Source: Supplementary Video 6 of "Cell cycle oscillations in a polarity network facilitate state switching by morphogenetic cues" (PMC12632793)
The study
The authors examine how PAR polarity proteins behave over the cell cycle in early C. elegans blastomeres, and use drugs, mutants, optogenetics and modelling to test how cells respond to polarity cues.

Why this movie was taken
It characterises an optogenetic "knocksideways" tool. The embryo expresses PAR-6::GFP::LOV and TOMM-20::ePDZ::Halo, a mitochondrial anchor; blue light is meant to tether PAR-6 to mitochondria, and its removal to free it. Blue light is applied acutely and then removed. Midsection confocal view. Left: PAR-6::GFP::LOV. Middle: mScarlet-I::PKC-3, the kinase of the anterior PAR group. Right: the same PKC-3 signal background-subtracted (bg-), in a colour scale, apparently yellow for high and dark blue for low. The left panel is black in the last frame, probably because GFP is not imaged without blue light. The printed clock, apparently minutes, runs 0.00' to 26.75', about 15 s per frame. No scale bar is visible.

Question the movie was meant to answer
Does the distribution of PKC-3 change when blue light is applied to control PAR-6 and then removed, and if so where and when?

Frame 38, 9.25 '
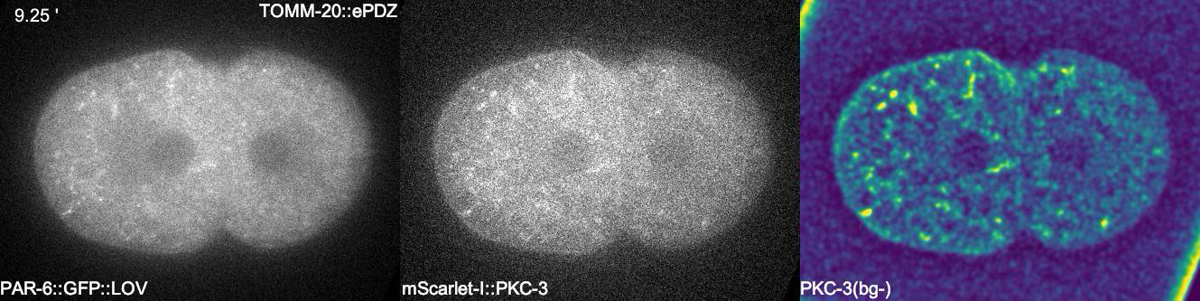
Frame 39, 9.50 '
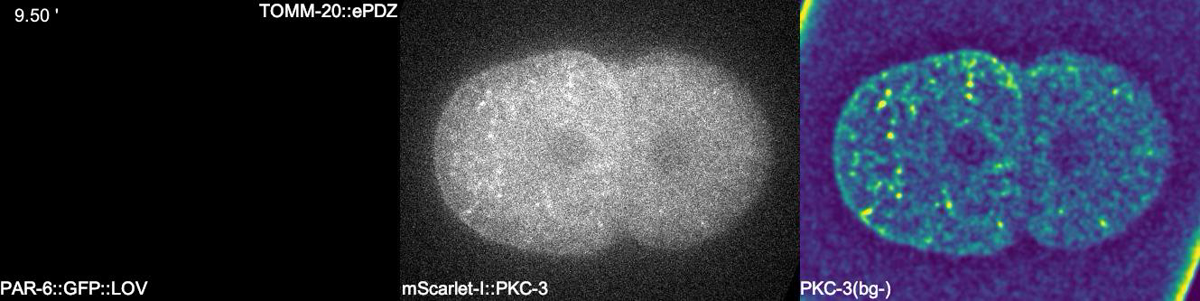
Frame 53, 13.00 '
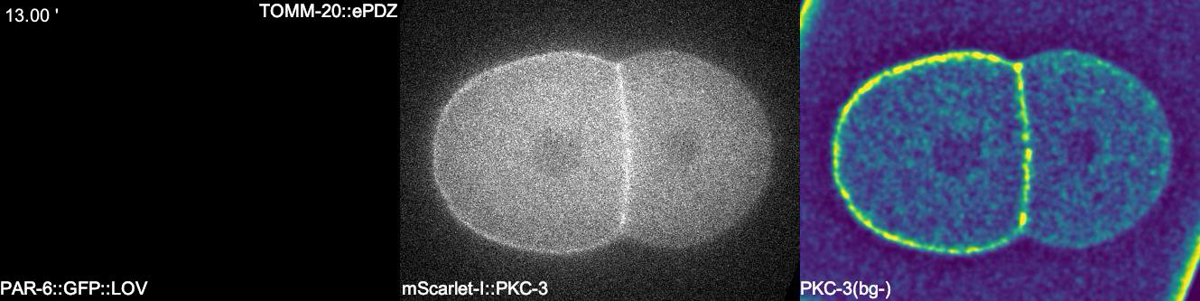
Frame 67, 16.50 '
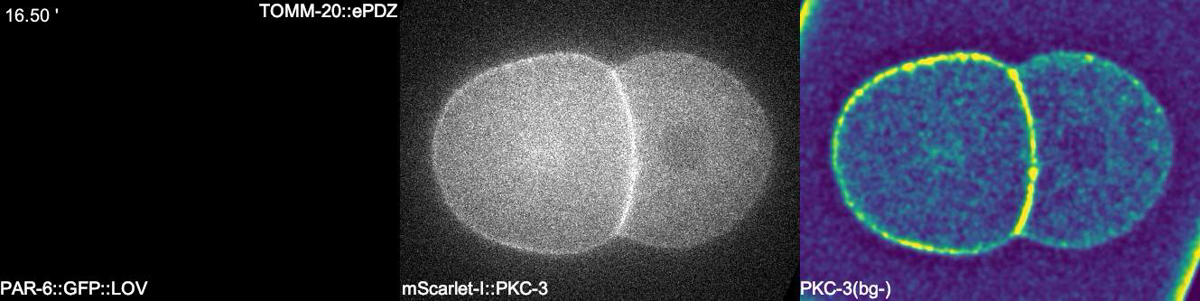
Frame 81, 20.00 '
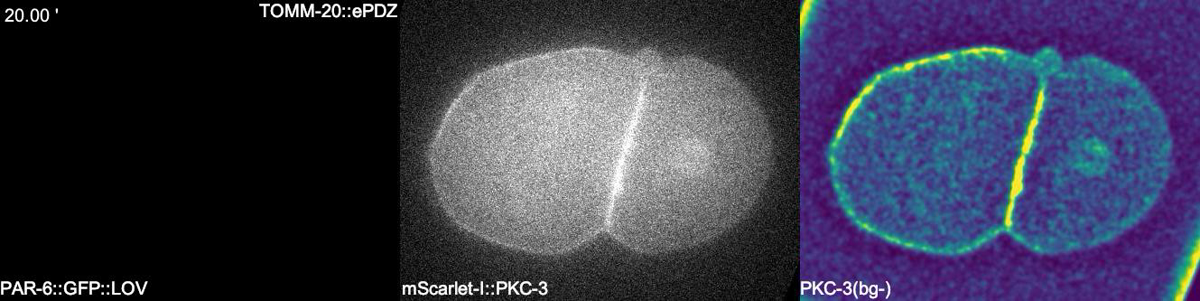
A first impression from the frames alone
Released PKC-3 reloads AB far more than P1 after minutes of near absence from the cortex. The frames show a nearly continuous PKC-3 rim around AB by about 11.75', while P1's outer cortex gains only a faint rim. Both cells had very little cortical PKC-3 throughout capture. The sister difference must therefore be stored somewhere other than in a strong cortical PKC-3 domain (inference). Candidates are posterior PARs already on P1's membrane, leftover PAR-3 or CDC-42 activity on AB, or simply AB's larger inherited PKC-3 pool. In established models the two PAR groups exclude each other, so an identity that survives removal of the anterior kinase is informative about memory.

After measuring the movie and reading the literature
Released PKC-3 refills AB's cortex more than P1's
In the one worm embryo filmed, when a trapped polarity protein was freed at the two-cell stage, its partner kinase PKC-3 returned strongly to the front cell's outer edge and only weakly to the back cell's; the likely but untested reason is that the back cell's membrane is already held by opposing proteins it inherited.

Nothing here tests cause: no posterior PAR, PAR-3 or CDC-42 is imaged, nothing is depleted, and there is one embryo.

While blue light holds PAR-6 on mitochondria, the zygote divides and both daughters show little PKC-3 at their edges. After the light goes off PKC-3 returns mainly to AB and the AB:P1 contact. I measured the outer cortex away from the contact.

The observation holds in 1 of 1 embryo. On raw images AB's rim falls from 38 to 13 and returns to 32, a gain of 18.6 [10.7-23.8]. P1's gain is 3.3 [-1.7-9.6], so on raw images P1's faint rim is not proven; the sister difference is, 14.6 [5.1-23.3]. The background-subtracted panel shows a P1 gain, 30 against AB's 87, and AB arcs beat P1 arcs in 143 of 144 pairs. Both cells reach half of their gain about 1.75 min after light-off, P1 loosely, so the difference is how much rather than a resolved delay. Cytoplasmic supply is not enough: AB/P1 is 1.25, and a P1 rim scaled to it would read 27-31, not 9.6.

One premise needs softening. AB is not empty during capture: it keeps about 24% [11-46] of its starting rim, above P1. A strong PKC-3 domain is unnecessary for the difference, but the movie cannot place the memory wholly outside PKC-3.

The ordinary explanation is likely. P1 is born with posterior PARs around its membrane. In the paper's always-light example PAR-2 rings P1 with no clear rim on the little of AB that is visible, and at four cells it is strong on P1's daughters and at most faint on AB's. PAR-1 and CHIN-1 oppose PAR-3 and CDC-42. Early but not late release lets PAR-6 onto P1 (S14c, n=6 each). P1's rim fades later, but AB's falls too and the relative ranges overlap, so I do not count that as support. A platform kept on AB remains open: PAR-3 has a published self-stabilizing asymmetry, though its recruitment needs PAR-6/PKC-3.

S14a prints this same embryo with the difference plain to see; the paper quantifies P1, not AB, and I found no text comparing sisters. What is left is an unremarked, measured instance of known mutual antagonism. The deciding test is release after PAR-1 and CHIN-1 removal, with PAR-3 imaged: if P1 then loads like AB, posterior PARs hold the difference; if not, AB does.

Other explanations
1. Residual PKC-3, PAR-3 or CDC-42 on AB seeds regrowth. About 17% as main cause, higher as contributor. FOR: AB residue is above P1 by 5.9 [2.8-12.0]; PAR-3 asymmetry can be self-stabilizing without posterior inhibition; absolute rim residue and recovery correlate (rho 0.74). AGAINST: in bg- excess they do not (rho 0.26, p=0.42), and standing upper/lower brightness could make the 0.74, as pre-capture and recovered rims also correlate (0.94). PAR-3's self-recruitment needs PAR-6/PKC-3, here trapped. Not excluded. The finding's own refuter (a residue on AB alone accounts for all recovery) is half met: the residue exists; whether it suffices is untested.
2. AB simply has more PKC-3. About 5% as sole cause: cytoplasm ratio 1.25 against rim ratio about 3.3, and the injected expected rim would be seen.
3. Segmentation, focus, bleaching or display. About 3%: raw and bg- agree on the sister difference, contour follows both cells, no raw clipping. P1's dimmer, shallower edge adds uncertainty.
4. Different release rate from mitochondria in the two cells. About 5%: same half-time within error, but P1's interval is wide.

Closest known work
Nearest, opened: PMC12632793 (source). Same embryo in S14a, same trap and release, P1 loading quantified. Left as new: only the measured sister comparison (AB gain against P1 gain, equal half-times, excess over the cytoplasmic ratio, residue on AB), in 1 embryo.
Nearest outside paper, opened (passages): PMC11383301. PAR-3 asymmetry self-stabilizes in zygotes without PAR-1 and is called a memory; PAR-1 or CHIN-1 each suffices to block posterior PAR-6/PKC-3. Differs: zygote, genetic, PAR-6/PKC-3 present.
PMC6214656 (opened, passages): the PAR-6::eGFP::LOV tool in zygotes, as an anchor for RGS-7; no trapping and release of PAR-6 in the passages read.
PMC5563072 (not opened, search abstract only): aPKC cycles between PAR-3 and CDC-42 assemblies in the zygote.
Searches found no paper measuring AB against P1 reloading after reversible PAR-6 removal; they cover titles and abstracts of open papers only.

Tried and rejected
A first threshold mask missed P1's dim edge and gave NaNs; dropped for a traced contour. A linear-extrapolation rim measure was insensitive even to the obvious zygote rim (7.7) and was not used. Residue-versus-recovery around AB was not decisive. A reload delay between sisters was looked for and not found. A P1-specific later decline was tested: it is real in absolute terms, but its relative interval overlaps AB's, so my earlier reading of it as rising feedback is withdrawn as evidence. The raw-image P1 gain was tested and includes zero. Other movies hold no release experiment.

